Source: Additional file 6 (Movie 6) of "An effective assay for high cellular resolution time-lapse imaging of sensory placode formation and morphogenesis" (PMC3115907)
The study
The authors culture transverse slices of chick embryo heads in collagen and film cells of the trigeminal ophthalmic placode, a region of surface ectoderm that supplies sensory neurons to a cranial ganglion in the underlying mesenchyme.

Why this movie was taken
To follow cell bodies in a slice without perturbation. The ectoderm was electroporated in ovo with H2B-RFP (nuclei) and membrane GFP; only H2B-RFP is shown, in grey. Both placodal and non-placodal ectoderm cells can be labelled; labelled cells in the mesenchyme come from the ectoderm. Single panel, widefield fluorescence, 20x, 45 µm z-stack, one stack every 3 min for 210 min, played at 10 fps. Slices for this purpose were generally at stages 14-15. No scale bar is visible in the frames supplied. The opening frame labels ectoderm and mesoderm (the text says mesenchyme); its lines and arrows are drawn by the authors. Red and green dots mark two example cells, each from when it could first be tracked.

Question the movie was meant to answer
How, if at all, do labelled nuclei change position within the ectoderm and relative to the tissue beneath it over time?

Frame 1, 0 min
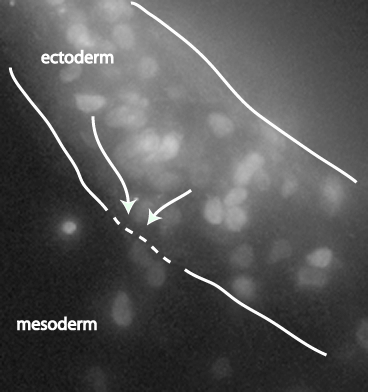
The ophthalmic trigeminal placode has probably released some cells already as filming begins. It is a thickened surface epithelium whose outer, apical face borders the outside and whose basal face rests on a basal lamina above the mesenchyme. From other work in chick, placodal cells that commit to a sensory neuron fate detach, cross gaps in that lamina and migrate inward, where they join neural crest cells to build the trigeminal ganglion. Cells that stay cycle, and in such epithelia their nuclei usually move apically to divide and basally between divisions, although a companion movie of this placode also shows a division on the basal side.

H2B-RFP marks the chromatin of electroporated ectoderm cells, so the movie can separate nuclear movement within the epithelium from exit out of it. Labelled nuclei lie at many levels between the two faces, as expected of a pseudostratified sheet, although the widefield stack probably overlays cells from different depths. A few dimmer nuclei lie just beneath the dashed stretch of the basal boundary and others sit deeper; being of ectodermal origin, they probably left earlier. The authors' arrows converge on that stretch, suggesting a shared exit site, but one frame cannot show motion. Nor can a nuclear label show whether a cell still holds an apical attachment, or whether it is placodal.

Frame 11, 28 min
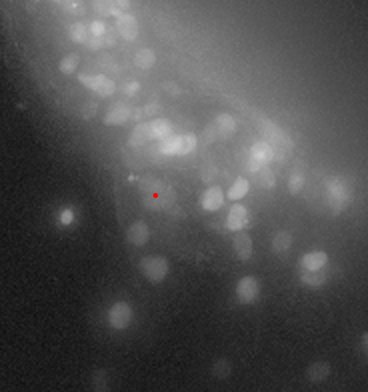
Ectodermal cells are shifting their nuclei basally toward the dashed stretch of boundary, which supports it as an exit site. The opening image is held until 11 min, so all this movement follows it. The nucleus the authors tag moves roughly one nuclear diameter basally, mostly between 14 and 20 min, then slows. It remains inside the epithelium, and because it overlaps an equally dim nucleus after about 20 min, its identity rests on the authors' tag. A neighbouring, untagged nucleus has moved a similar distance ahead of it and now lies at about the opening boundary, although that outline is no longer drawn. The sheet around them creeps slightly the other way, apically, so drift cannot explain the descent.

Such stepwise basal movement could be actomyosin- or microtubule-driven nuclear translocation, either before delamination or as ordinary interkinetic migration. Only continued passage into the mesenchyme would distinguish them. Traffic is not all basal: higher up, neighbouring nuclei separate, and one near the apical face now looks more compact and brighter, possibly nearing mitosis, though refocusing could look the same. The deeper labelled cells barely advance, so migration beyond the boundary is slow or intermittent here.

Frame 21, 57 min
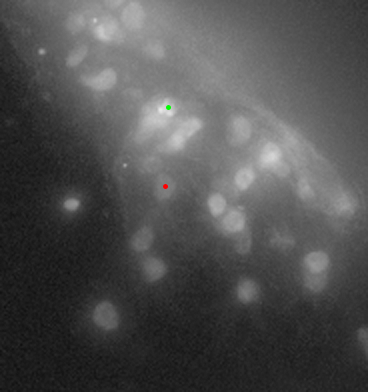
Nuclear traffic in the ectoderm now runs apically as well as basally, as interkinetic migration would predict. The newly tagged cell's nucleus is compact and bright, and lies nearly one nuclear diameter apical of where a similar bright nucleus sat at 43 min. It is probably the same one, although it cannot be singled out at 45 min and the tag starts only at 48 min; it then pauses. Such condensation could be chromatin packing before mitosis, and a quick apical step would fit the actomyosin-driven movement of nuclei before division known from zebrafish retina [PMC2791877]. It has not visibly divided and still lies short of the apical surface. A dying cell's pyknotic nucleus remains possible. Its neighbour lengthens along the apicobasal axis, as if squeezed between crowded cells or moving itself.

The first tagged nucleus holds its level, then slips back apically by roughly half a diameter, mostly after 54 min. This weakens my earlier reading of its basal step as movement toward exit. No nucleus clearly enters the mesenchyme here, although one cell already there moves slightly farther from the ectoderm, mainly after 43 min.

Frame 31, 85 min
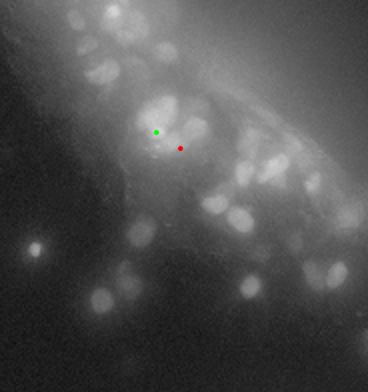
Tagged ectodermal cells now move their nuclei toward one another in opposite directions, so the whole sheet's drift cannot account for both. The first climbs nearly two diameters apically, mostly after 65 min, more than undoing its early basal step. The second descends about one diameter by 71 min, then holds at about the same level as the first, without visibly dividing. I should withdraw my suggestion that it was nearing mitosis; a dying cell remains possible, since bright specks lie nearby, though overlapping nuclei obscure it.

The untagged nucleus that led the way to the boundary also climbs, by about one diameter until 71 min, before returning basally by 85 min. Two cells retreating from the exit site together suggests a local recoil or crowding as well as individual interkinetic movement; the ectoderm as a whole shifts apically by only about a quarter of a diameter. An early basal step therefore need not mean immediate exit.

In the mesenchyme, a compact, bright nucleus moves away from the ectoderm slowly, then advances over one diameter between 79 and 85 min. Closer to the boundary, one nucleus resolves into two that shift deeper. No condensed chromosomes precede this, so overlapping cells sliding apart are likelier than division. No nucleus clearly clears the boundary.

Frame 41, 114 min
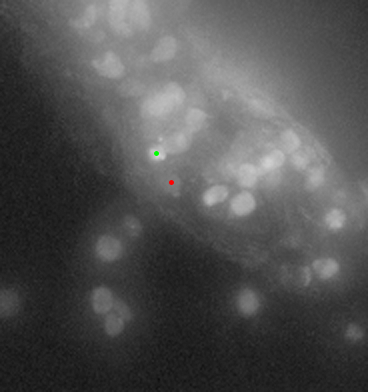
The untagged ectodermal cell that led toward the exit site leaves the epithelium, the first exit the movie shows. Its nucleus moves about one and a half diameters basally and clears the apparent basal edge between about 88 and 102 min, while that edge itself withdraws apically; a dimmer nucleus appears close behind. A companion movie of the same slice shows its membrane-labelled body beyond the ectoderm. Both tagged cells also carry their nuclei basally while nearby nuclei hold level or shift apically. The fainter one descends about one and a half diameters and the brighter nearly one; both remain inside, so delamination and interkinetic migration are both possible. The brighter nucleus is now small and dense with a satellite speck, which favours pyknosis without proving apoptosis.

Farther along the basal side, an ectodermal cell goes through mitosis. Its smooth nucleus turns granular by 96 min, condenses into irregular chromosomes at 99-105 min, lines up as a plate at 108-111 min and separates into two parallel plates at 114 min. Placodal cells here evidently can divide without first reaching the apical surface.

Deeper in the mesenchyme, two nuclei advance nearly two diameters and gather around a third that has stalled.

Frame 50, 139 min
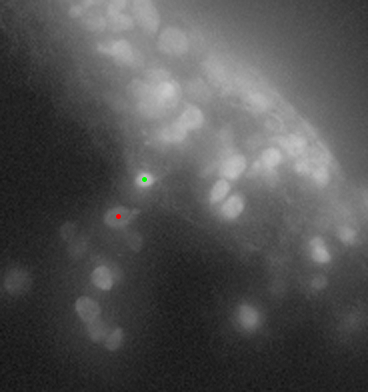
The first tagged cell now leaves the ectoderm, following the untagged cell that left before it. Its nucleus travels about two and a half diameters basally, pausing near 119-122 min, then passing what appears to be the epithelium's basal edge by about 136 min. Neighbouring ectodermal nuclei hold their level or creep apically, so slice drift cannot explain this. Continued passage into the mesenchyme now favours delamination; the earlier back-and-forth may have been interkinetic migration or failed attempts before release. A small labelled speck trails it, possibly a nuclear bleb or unrelated debris.

The second tagged nucleus stalls until about 131 min, then drops roughly one diameter to the basal edge, following nearly the same path. That fits a shared gap in the basal lamina, though the lamina is unlabelled. Its satellite speck no longer accompanies it, but it stays small and dense, so passive expulsion of a dying cell remains possible.

The dividing cell farther along completes its division: its two chromatin masses move apart and round up into a pair of dim daughter nuclei by about 125 min, both still near the basal side. Ahead, mesenchymal cells advance and the cluster strings out, resembling streaming toward the ganglion.

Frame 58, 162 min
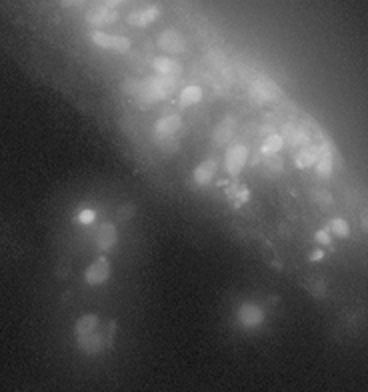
The second tagged nucleus also leaves the ectoderm. It moves about two and a half nuclear diameters, with half of that between 148 and 153 min, and ends in the mesenchyme level with the first cell, which has advanced about one diameter. It starts down nearly the same path, then veers past its slower predecessor. The dense nucleus stays in one piece, but that does not show a living, crawling cell. In a companion movie of the same slice the first tagged nucleus sits inside a membrane-labelled cell body, while no membrane rim is resolved around this one. It may belong to a cell without membrane label, or be a condensed corpse pushed out and carried along by its neighbours.

A nucleus still near the basal boundary turns lumpy by 145 min, then breaks into unequal clumps by 162 min. With no paired daughters, this favours apoptotic fragmentation. Farther along, the smooth, bright neighbour of the recently divided cell elongates at 139-142 min and by 145 min has split into unequal compact pieces with small specks between them, with no prior plate, so it too is probably dying. The ectoderm as a whole keeps withdrawing apically from the cells that have left.

Ahead, the mesenchymal cells bunch up rather than advancing as a stream.

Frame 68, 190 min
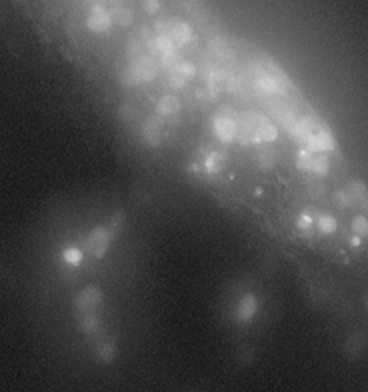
The second tagged nucleus keeps moving deeper after leaving the ectoderm and remains whole. It advances about two of its own diameters, with no single dominant burst, and overtakes a dimmer nucleus that barely advances. It stays close beside that cell, and the companion membrane movie still resolves no cell outline around it, so this could be migration or carriage of a condensed corpse by neighbouring cells. A fainter follower stretches toward the slower cell. Ahead, the bunched nuclei rearrange into a loose chain, which could reflect contact between migrating cells. No new exit is visible.

In the ectoderm, cell death now seems likelier than division for the clumped nucleus near the basal edge: its unequal fragments scatter without forming daughters. Its smooth neighbour blurs after 170 min, and clumps then appear over it; it may be dying too, or engulfing the debris. Farther along, a dense body lies within or over a rounded, paler nucleus; it is probably one of the pieces shed by the nucleus that broke up there, perhaps engulfed, rather than a metaphase plate.

Several ectodermal nuclei shift about one diameter apically, mainly after 176 min. Both faces of the sheet move the same way, by about half a diameter, so much of this is collective withdrawal of the ectoderm, faster than before, rather than interkinetic migration.

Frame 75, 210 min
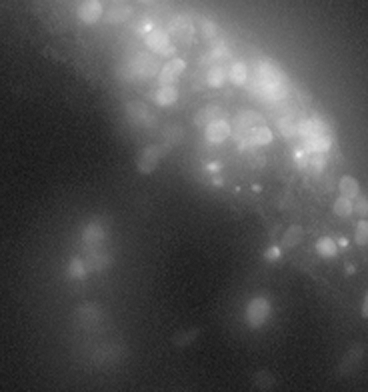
A further ectodermal cell may be starting to leave near the site the tagged cells used. Its nucleus moves about one diameter basally between 190 and 210 min, mostly after 196 min, and narrows at the basal edge, while a neighbour higher up shifts slightly apically. That opposition fits active movement, but the nucleus has not clearly separated from the epithelium.

The dense body farther along moves away to the basal edge, mainly after 199 min, and leaves behind a paler, elongated nucleus, probably the one it had lain on or within. It forms no daughters, so it is best read as pyknotic debris rather than a metaphase plate. A second dense body stays beside a smooth, healthy-looking nucleus. The clumped nucleus separates into round bodies at 193 min, then only scattered pieces remain, strengthening the case for apoptosis.

In the mesenchyme, the second tagged nucleus slows to about half a diameter, and both neighbours draw up beside it, consistent with loose, contact-influenced movement. The whole chain blurs and dims after 199 min, which is probably defocus rather than loss of chromatin.

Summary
The ectoderm is a crowded epithelium whose nuclei shift between apical and basal levels while some cells leave into the mesenchyme. From other chick work, placodal cells leave through gaps in the basal lamina to supply neurons to the trigeminal ganglion, migrating along corridors of neural crest cells [PMC9475207].

Labelled cells already lie below the ectoderm at the start; the opening image is held until 11 min. Ectodermal nuclei then move both ways: the first tagged nucleus steps basally, climbs back by 85 min, then descends again. An untagged nucleus ahead of it makes a similar excursion and is the first seen to leave, at about 88-102 min. The first tagged nucleus passes the apparent basal edge by about 136 min. The second, compact nucleus follows nearly the same path, moving fastest at 148-153 min, and lies in the mesenchyme by 162 min. A further nucleus narrows at the basal edge from 204 min. One ectodermal cell divides on the basal side: plate at 108-111 min, separation at 114 min, two daughters by about 125 min. Nearby nuclei fragment from about 145 min, probably through apoptosis. Throughout, the whole ectoderm withdraws apically by between one and two nuclear diameters, faster late on, while a lone labelled mesenchymal cell nearby does not follow.

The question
Yes: labelled nuclei move both ways within the ectoderm, and some move basally into the tissue beneath. For one untagged and the first tagged cell the movie answers this clearly: both reverse direction, descend and exit. For the second tagged nucleus, exit is clear but active migration is not. The sheet's own movement is apical, opposite to the exits, so it cannot explain the basal movements; it does add to apical shifts and widens the gap behind cells that have left.

For the population the answer is partial. Overlap hides identities, and neither basal lamina nor apical attachment is shown. The movie therefore cannot establish exit rates, placodal identity, or whether early reversals were interkinetic migration, local recoil or failed exits.

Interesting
1. The second tagged nucleus is compact and bright from about 48 min, yet stays whole through exit. A companion movie of the same slice resolves no membrane label around it outside the ectoderm, unlike the other leavers. It could be a dying cell expelled and carried by neighbours, or a living cell without membrane label. Confidence in compaction is high, in cause low. Live caspase reporters, followed by neuronal marker staining, would help.

2. Three nuclei leave by nearly the same path within about an hour, and another may be starting nearby. Earlier leavers might keep a lamina gap open, or one weak spot might serve several cells. Confidence is moderate for the shared path, low for cooperation. Live laminin labelling and ablation of the first leaver would test this.

3. Division and death occur side by side on the basal side of the ectoderm: one cell divides there, and its neighbour fragments about half an hour later. Basal division may mean that some placodal cells leave the usual apical cycle of division; the death could be developmental or damage from slicing, electroporation or illumination. Confidence is high for the division, fairly high for apoptosis, low for cause. Phospho-histone and caspase staining in unfilmed slices and intact, unelectroporated embryos would separate these.

